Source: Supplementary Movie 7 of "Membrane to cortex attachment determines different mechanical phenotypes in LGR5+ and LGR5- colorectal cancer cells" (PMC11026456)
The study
The authors use human colorectal cancer patient-derived organoids to compare the mechanics of cells that do or do not express the stem cell marker LGR5, as single cells and as multicellular clusters.

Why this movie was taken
It is the LGR5-low example in the comparison of clusters grouped by LGR5 level; a companion movie shows an LGR5-high cluster. Organoids (apparently the main line, PDO7) were taken out of 3D matrix and placed on a soft (3 kPa) polyacrylamide gel coated with collagen I; imaging began 24 h after seeding. No drug treatment is stated. Left: phase contrast with TdTomato, knocked in at the LGR5 gene, so LGR5+ cells are red and LGR5- cells unlabelled. Right: the same cluster with the traction it exerts on the gel, computed from displacement of beads in the gel; colour gives traction size, and arrows (red here, not TdTomato) give traction vectors. One frame per hour, printed clock 0 to 15 h. Scale bar 25 µm.

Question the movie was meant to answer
How do the shape, position and substrate tractions of an LGR5-low cluster behave over time on a soft gel?

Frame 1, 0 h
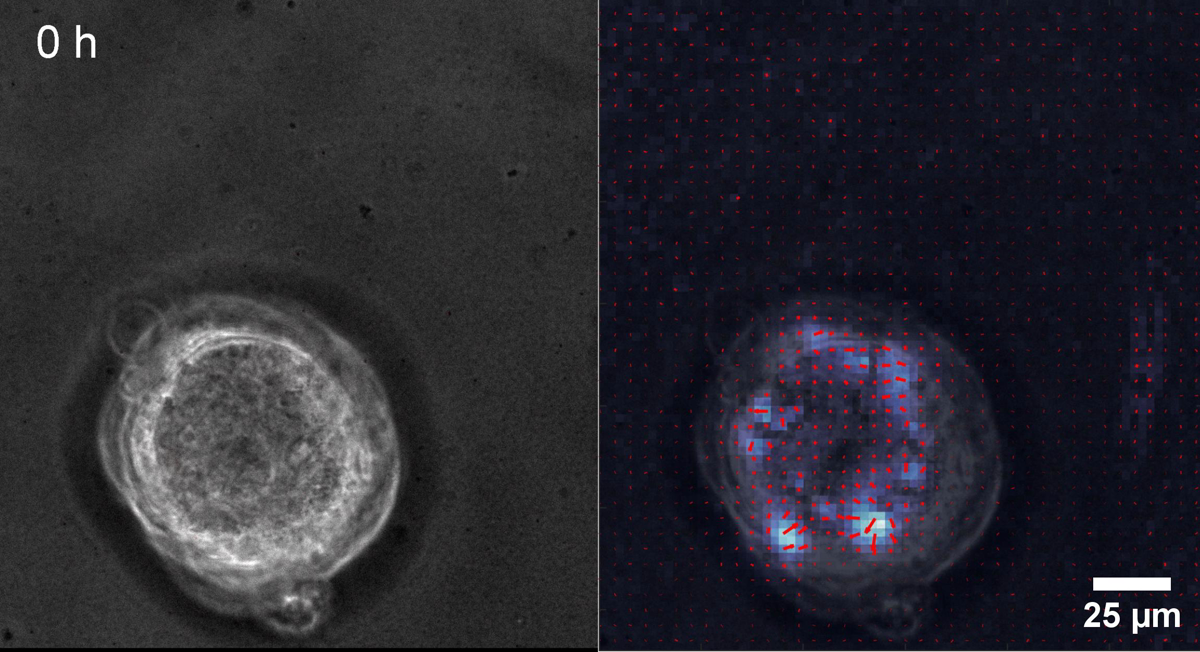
This cluster is a piece of human colorectal tumour epithelium: cells bound to one another by cadherin junctions, each with a contractile actomyosin cortex, now resting on collagen I that they can grip through integrins. In epithelial clusters generally, shape reflects a contest: cortical tension and cell-cell adhesion round the group up, while adhesion and protrusion at its base spread it. Myosin pulling through basal adhesions deforms the soft gel, and the bead displacements report that pull. The experiment asks how this balance plays out, and whether the cluster moves, when few cells express LGR5; no TdTomato is evident here, consistent with an LGR5-low group.

A day after seeding, the cluster is still compact and dome-like, nearly 100 µm across, with a smooth, phase-bright rim and no obvious lamellipodia. It has nevertheless engaged the substrate: traction forms a patchy ring well inside the outline, strongest at two sites on one side and weak in the centre. The cells therefore probably grip the gel mainly around the edge of a basal footprint smaller than the body, with the flanks overhanging. The grainy central disc roughly matches that footprint, though a lumen seen from below could look similar. A small rounded body at the margin may be an extruded or dying cell.

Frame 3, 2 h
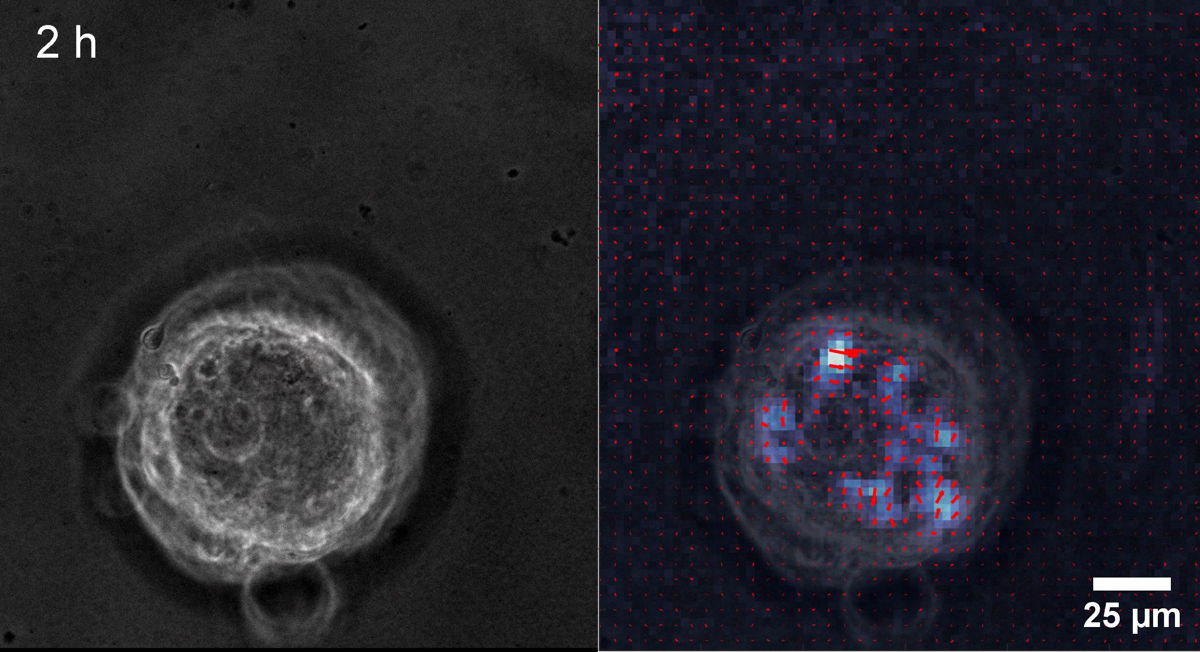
The cluster stays rounded and holds the gel at a few shifting sites rather than spreading. Its outline is about as wide as before, with no lamellipodia, so cortical tension and cell-cell adhesion still win over basal spreading. Traction remains in patches under the body. The strongest patch stays along the same edge of the footprint from 0 to 1 h, displaced by only about 15 µm; by 2 h it has weakened and another dominates on the opposite side. Many vectors point outward or along the edge, unlike the inward pull typical of spread epithelial islands. Individual adhesion sites are probably strengthening and failing over an hour or two, without a coordinated contractile ring. Meanwhile the whole body has shifted roughly 10 µm against stationary debris, suggesting that weak anchorage lets it roll or slide.

Clear, rounded protrusions appear and vanish around the flanks, probably blebs pushed out by cortical pressure. The marginal body I suggested was extruded or dying has given way to a large clear bulge, making blebbing a better guess, though a swelling, dying cell remains possible.

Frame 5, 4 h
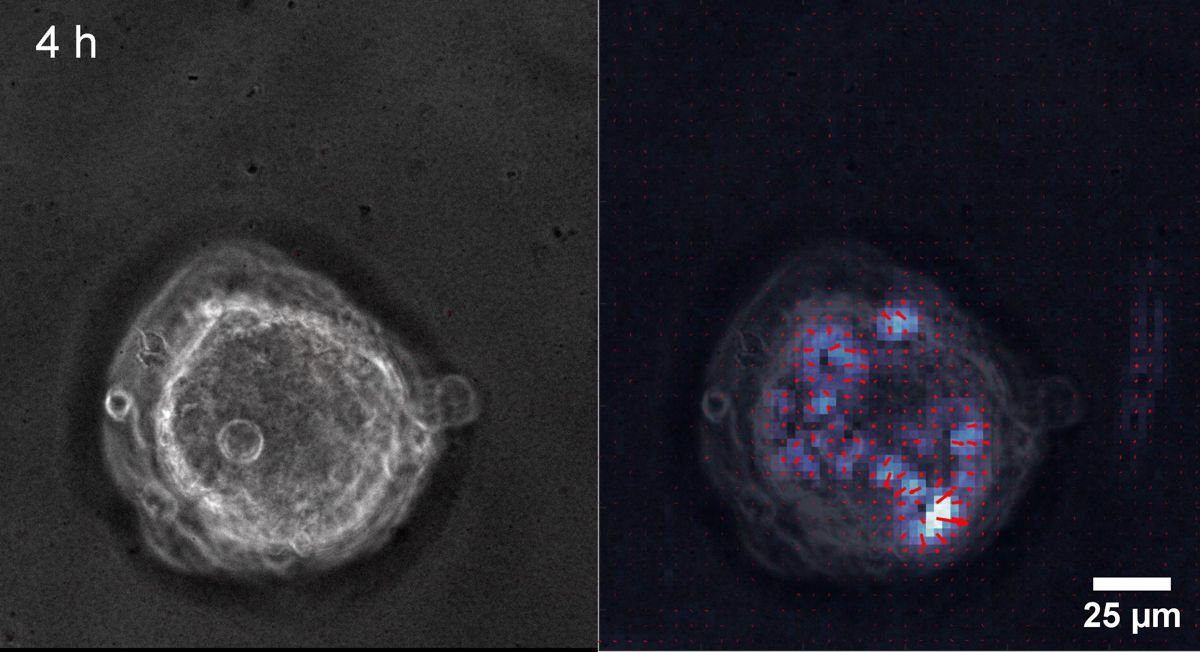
The cluster now holds one gripping site while its body deforms above it. The traction patch low on the footprint, on the side away from the small marginal bodies, was moderate at 2 h, is still there at 3 h and is the strongest by 4 h, at nearly the same place on the gel. The peak shifts between sites, but this region stays engaged for hours. Vectors there fan in several directions, some outward, so the cells still show no coordinated inward pull.

The outline changes from nearly round to blunt-cornered, and the central disc widens slightly. That could mean a little more basal contact or uneven cortical tension among the cells, but without lamellipodia it is not clear spreading. The body moves about 8 µm away from its former lower margin by 3 h, then bulges back toward its starting side, so its net shift by 4 h is only about 3 µm. It sways about its grips rather than making headway.

The large bulge is gone and another sits on a different flank. Separate blebs are likely, though hourly frames cannot exclude one being carried around by rotation. The ring in the disc persists, smaller and sharper, perhaps a vacuole or small lumen.

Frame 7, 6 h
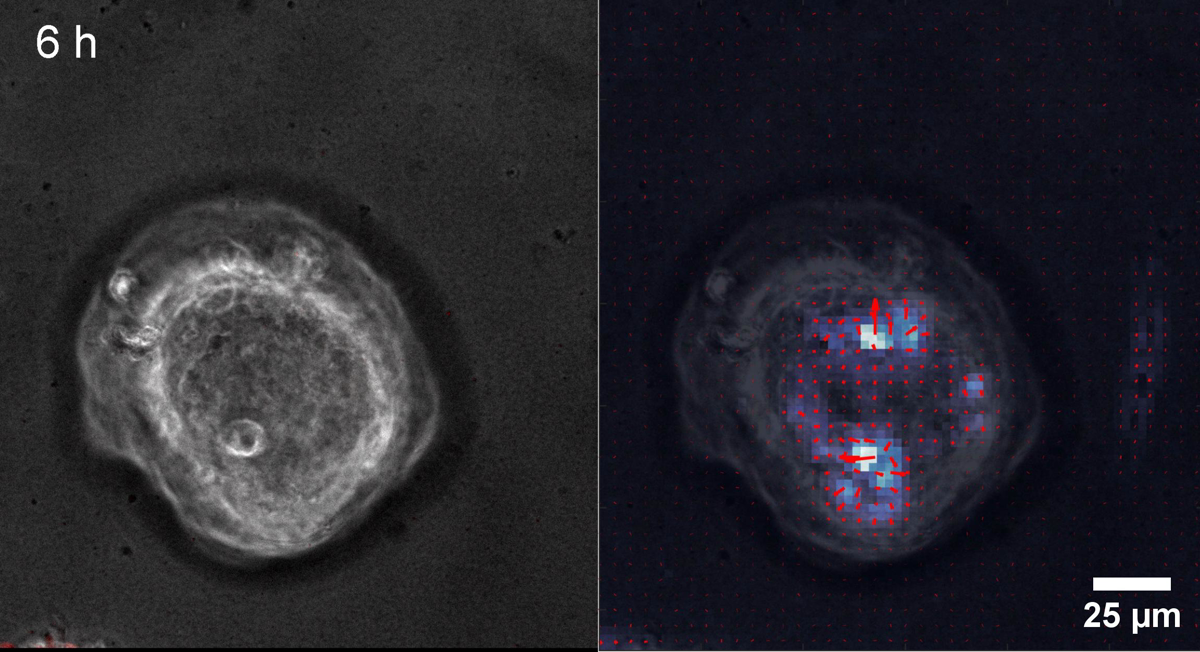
The cluster leans over its grips instead of carrying them along. By 5 h the body bulges and elongates away from its former strongest grip, then rounds partly by 6 h, its centre displaced about 14 µm. The former main patch fades and a new site takes over nearly 30 µm away on the same side, while a moderate patch on the advancing side strengthens and stays within about 10 µm of its place on the gel. By 6 h two opposed sites dominate around a weak centre, still without consistently inward vectors. Probably, surviving and replacement adhesions share the load while cortical tension shifts the cells above.

The central disc now extends well beyond the traction, so I was wrong to treat its edge as a good proxy for the footprint. Its small ring stays fixed over the gel, perhaps near anchored basal cells. If correctly matched, one flank body passes another, arguing against rigid rotation.

TdTomato appears at the field edge from 5 h, probably in a neighbour; it remains essentially absent here, supporting low LGR5.

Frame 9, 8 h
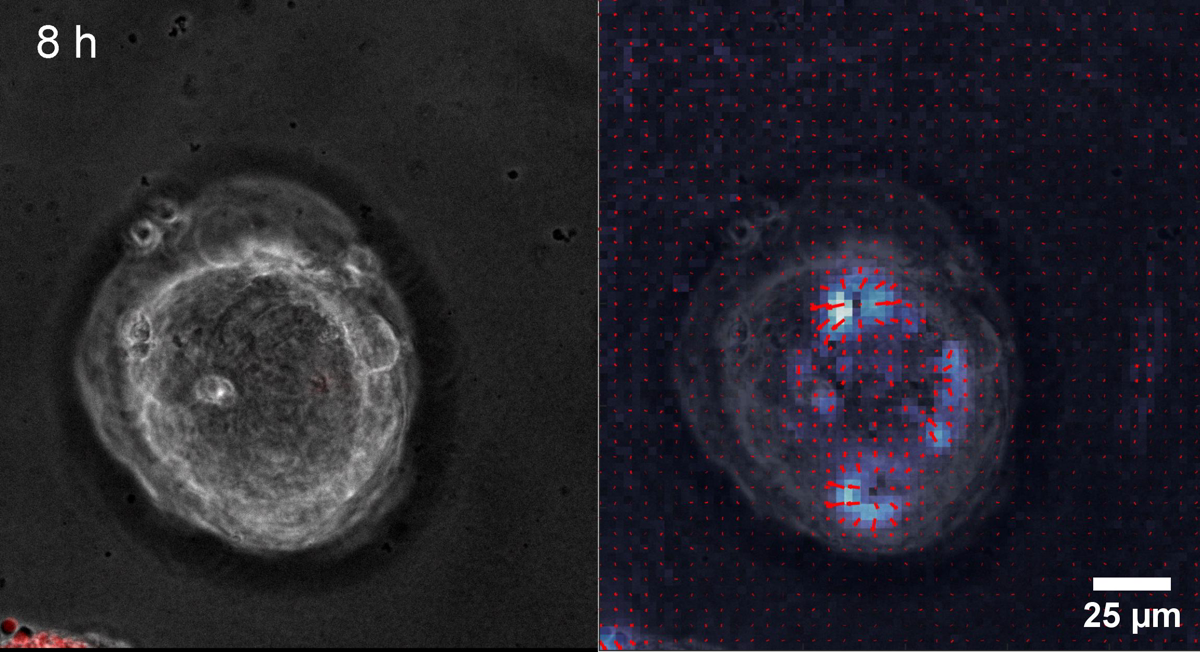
The cluster redistributes its grip outward without visibly spreading. Its two main traction sites separate from roughly 40 to 60 µm, mostly by 7 h, and by 8 h an arc on a third flank strengthens, making a broken ring again around a weak centre. Within both main sites, vectors radiate from a low-force core. Local pressing or outward pushing by the base could produce this, so adhesion-based pulling is not the only explanation; raised background noise makes weak tractions less reliable.

The body compacts slightly, then bulges on one side by 8 h, still without lamellipodia. Transient clear blebs recur around it, consistent with a pressurised cortex.

The small ring shifts nearly 20 µm, much farther than the body, while one flank body barely moves. I was wrong to tie the ring to anchored cells; cells or luminal contents probably rearrange internally.

A faint TdTomato speck appears inside the cluster, perhaps a weakly LGR5-expressing cell or autofluorescent debris. The neighbour, now clearly TdTomato-positive, enters farther.

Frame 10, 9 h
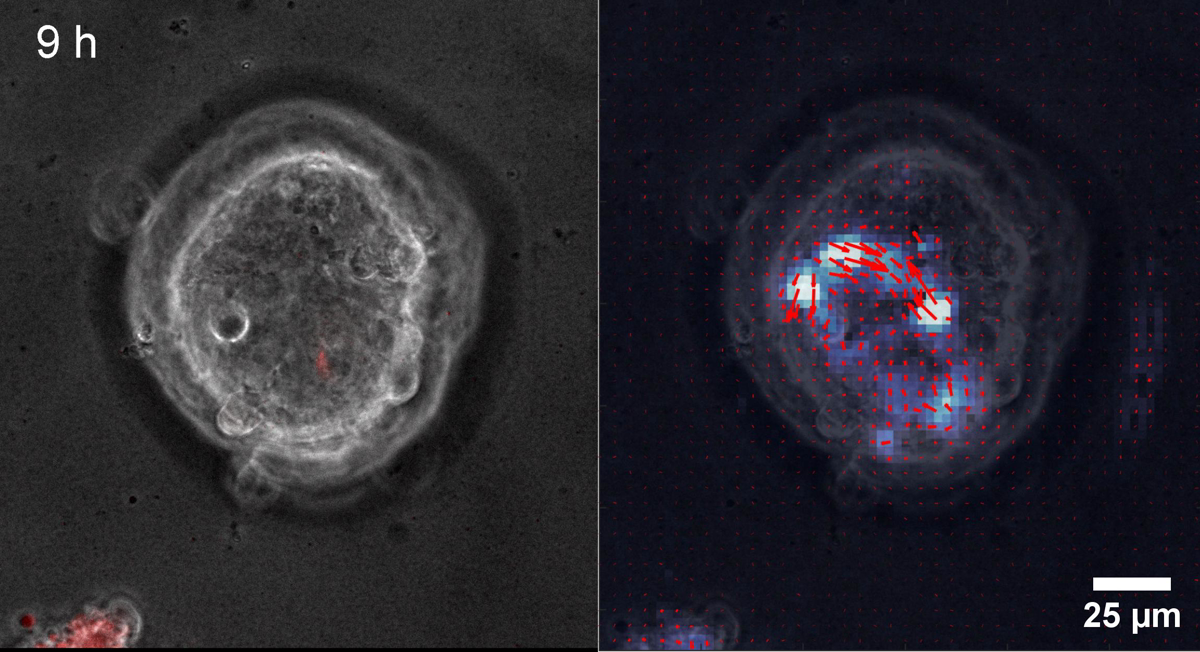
The cluster makes its largest move so far, about 30 µm in an hour against stationary debris, while staying rounded and without lamellipodia; its outline is now about 120 µm across, a fifth wider than at the start. It travels roughly toward the flank that bulged at 8 h. The strong grip on the opposite side is lost, and its old site now lies near or beyond the trailing margin. Detachment there probably let stored cortical and adhesive tension pull the body forward, although hourly frames cannot show which came first.

The remaining traction is the strongest so far and concentrated in an arc under the middle and trailing half, with almost none under the advancing flank, so the front probably overhangs the gel. Two parts of the arc now pull toward each other, as expected if contractile cells bridge two adhesion sites; this favours adhesion-based pulling over local pushing there. The strongest grips lie about 15–20 µm from the nearest one at 8 h, so my earlier picture of the body leaning over fixed grips no longer suffices, although a moderate patch on the trailing side stays close to its 8 h place.

The TdTomato speck, now brighter, moves only about 8 µm and the ring about 20 µm. This lag suggests internal shear or partial rolling. Blebs persist.

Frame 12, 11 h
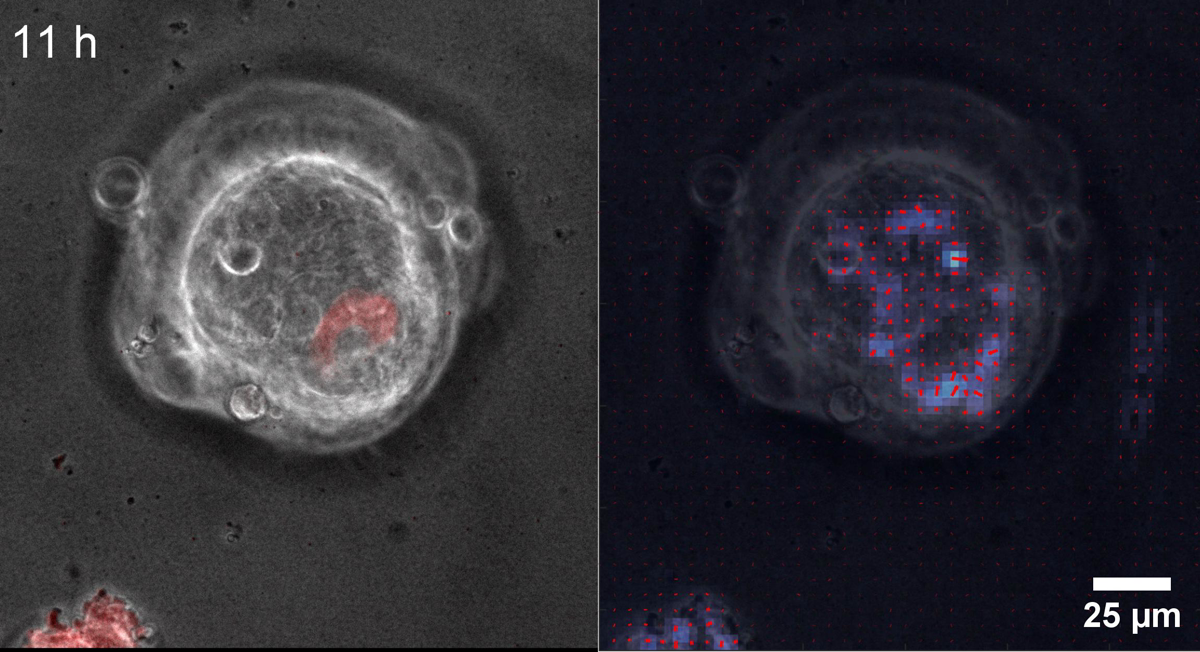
The cluster trades its strong arc of grip for a weaker, more distributed one, and its migration slows. Most of the intense 9 h arc is gone by 10 h, when traction peaks under the opposite flank. That is not a new site: a moderate patch was already there at 9 h and is retained at almost the same place on the gel. By 11 h it also weakens, leaving a broken ring of low traction. Vectors along that flank point mostly inward, the pattern expected if myosin pulls through peripheral adhesions, though elsewhere they stay weak and mixed. Adhesion turnover or lower contractility could explain the drop. The body shifts only about 10 µm and bulges over previously exposed debris, without lamellipodia.

The TdTomato speck expands into a crescent roughly 30 µm across, so at least one cell here probably expresses LGR5. Its area grows about tenfold while its brightness per area rises only modestly, which favours an already labelled cell spreading or moving into view, perhaps settling toward the gel, over rising expression. The small ring again drifts about 20 µm.

I grouped the flank bodies too readily as blebs: at least one stays recognisable for two hours, better fitting a shed cell or vesicle.

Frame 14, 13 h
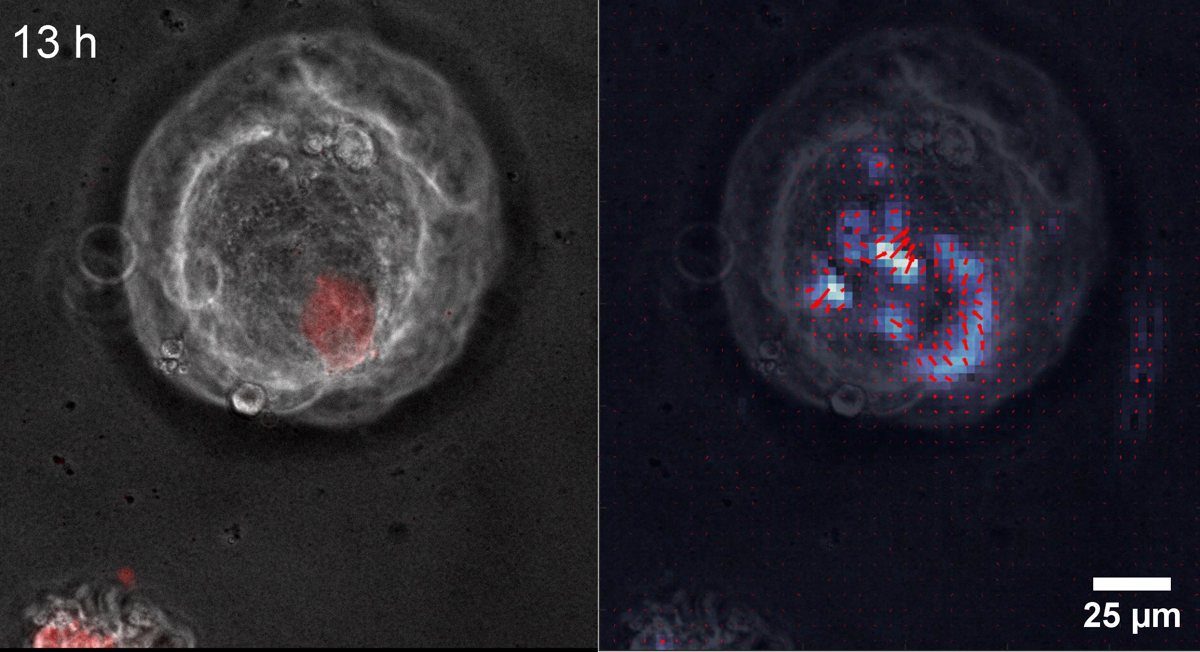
The cluster rebuilds strong grips under its trailing half while its body moves off them. At 12 h one edge site is strongest, and a weak, broad patch lies on the opposite side under the TdTomato-positive cell; by 13 h the edge site persists, a second peak appears near the middle, and the broad patch sharpens into an arc around the rim of the labelled cell. Vectors along the arc point inward over that cell, whose centre carries less traction, so it may be pulling through adhesions at its own edge, although unlabelled neighbours could contribute. The body shifts about 12 µm, mostly in the last hour, over an almost traction-free leading flank, while the labelled cell moves only about 5 µm over the gel. It therefore probably sits at the base, anchored, as overhanging cells advance. There are still no lamellipodia.

The TdTomato crescent closes into a ring around a clear core of about 13–15 µm, then becomes a compact, angular patch with only a dimmer core. Total signal hardly changes between ring and patch, so new expression is not the cause; a labelled cell probably curved around an unlabelled cell or vacuole before reshaping or turning, though a focal change could contribute.

One marginal body stays fixed over the gel as the cluster moves, supporting a shed, gel-bound cell.

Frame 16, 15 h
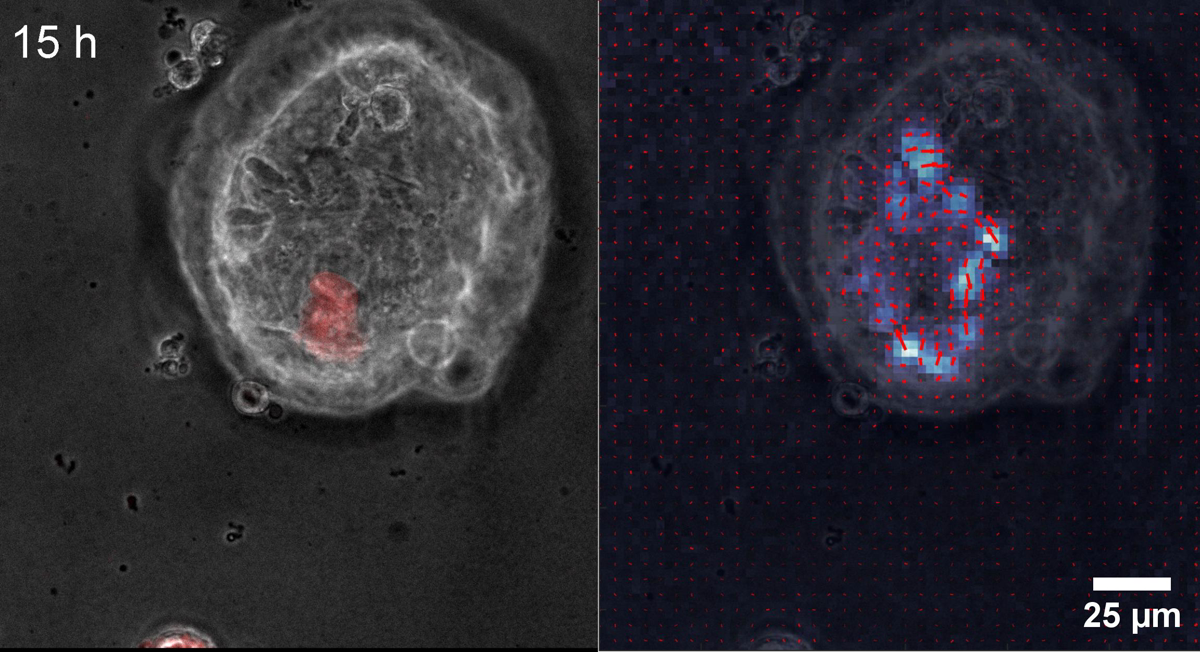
The cluster keeps moving but changes direction, retaining grip mainly under its trailing side. By 14 h it pulls back at least 13 µm from the fixed, shed bodies, its leading edge leaving the field, while traction spreads into a broad ring with one strong peak at the retreating margin, where vectors point inward. By 15 h it moves roughly sideways by another 15 µm or so, leaving the advancing flank almost traction-free. Loss and renewal of grips probably steer it, without a stable front.

The TdTomato-positive cell stretches to nearly 40 µm, its foot at the 14 h peak, then shortens to about 30 µm as the grip at its foot shifts. Its centre moves only about 3 µm over the gel in these two hours, and traction still follows its rim around a weaker core. It is therefore probably an anchored, load-bearing cell, but unlabelled neighbours could generate part of that force. Its persistence argues against the debris I considered earlier.

The central disc widens from about 80 to 100 µm and the outline reaches about 130 µm, perhaps by basal flattening, though traction does not widen with them. New dark clefts suggest folding or loosened cell contacts. Thus this LGR5-low cluster ends motile, without lamellipodia and with unsteady, off-centre grips.

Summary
This cluster of tumour epithelial cells grips collagen I through a few adhesion sites that turn over within hours, while cortical tension and cell-cell adhesion probably keep it rounded. At 0 h it pulls in a patchy ring well inside its outline. By 4 h one grip dominates, and by 8 h the load has passed to two opposed sites and a side arc. At 9 h the grip opposite the advance is lost and the body moves about 30 µm. Traction weakens by 11 h, then rebuilds mostly under the trailing side as the cluster changes direction by 15 h. Net travel is roughly 85 µm against stationary debris, with no lamellipodia.

The outline widens slowly from about 100 to 130 µm, while the traction zone shows no growth trend. Flattening or fluid filling a lumen could explain this; growth alone seems too slow. One TdTomato-positive cell, a speck from 7 h, becomes obvious by 11 h and then stays almost fixed over the gel.

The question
The movie answers this partly. On 3 kPa gel this LGR5-low cluster stays rounded and cohesive but enlarges in outline (0, 4, 8, 11, 15 h). It is motile, averaging at least 5 µm per hour, with its largest step at 9 h and turns at 14–15 h. Its tractions are patchy and often have a weak centre. Most sites change within hours, but one region on the trailing side stays engaged, at varying strength, from 9 to 14 h. Inward alignment is local and intermittent. The LGR5-high companion, on the same colour and arrow scales, differs sharply: it lies flat with pointed edges, pulls more strongly and inward around its whole rim, and its centre shifts only about 17 µm in 15 h. Traction magnitude has no printed scale here, and height and basal contact are not seen. One cluster of each kind, this one containing a visible TdTomato-positive cell, cannot show that low LGR5 causes the difference; that needs replicates.

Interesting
The outline enlarges without matching growth of the traction zone. The cluster may inflate or flatten over unanchored gel. I am confident of the widening, not its cause. Confocal stacks with a membrane dye would give height, volume and lumen size; blocking fluid secretion would test inflation.

The TdTomato-positive cell grows from a speck at 7–8 h to a crescent at 11 h, a ring at 12 h and a compact patch by 13 h. Its area grows far more than its brightness, so a labelled cell settling or spreading at the base is likelier than new LGR5 expression. From 11 to 15 h it shifts less than 10 µm over the gel while the cluster moves nearly 30 µm. At 13–15 h traction follows its rim around a weaker core, pointing inward at 13 h and at its foot at 14 h. It may be an anchor in an otherwise weakly held cluster, but this is one cell and neighbours overlap it. Nuclear tracking with reporter imaging in 3D, then ablating the cell during traction measurement, would test this.

Advancing flanks carry little traction at 9, 13 and 15 h, so release at the rear or shifting body weight may drive movement instead of a pulling front. The pattern is fairly clear, the mechanism uncertain. Faster imaging with labelled paxillin and myosin, plus local release of trailing adhesions, would test it.

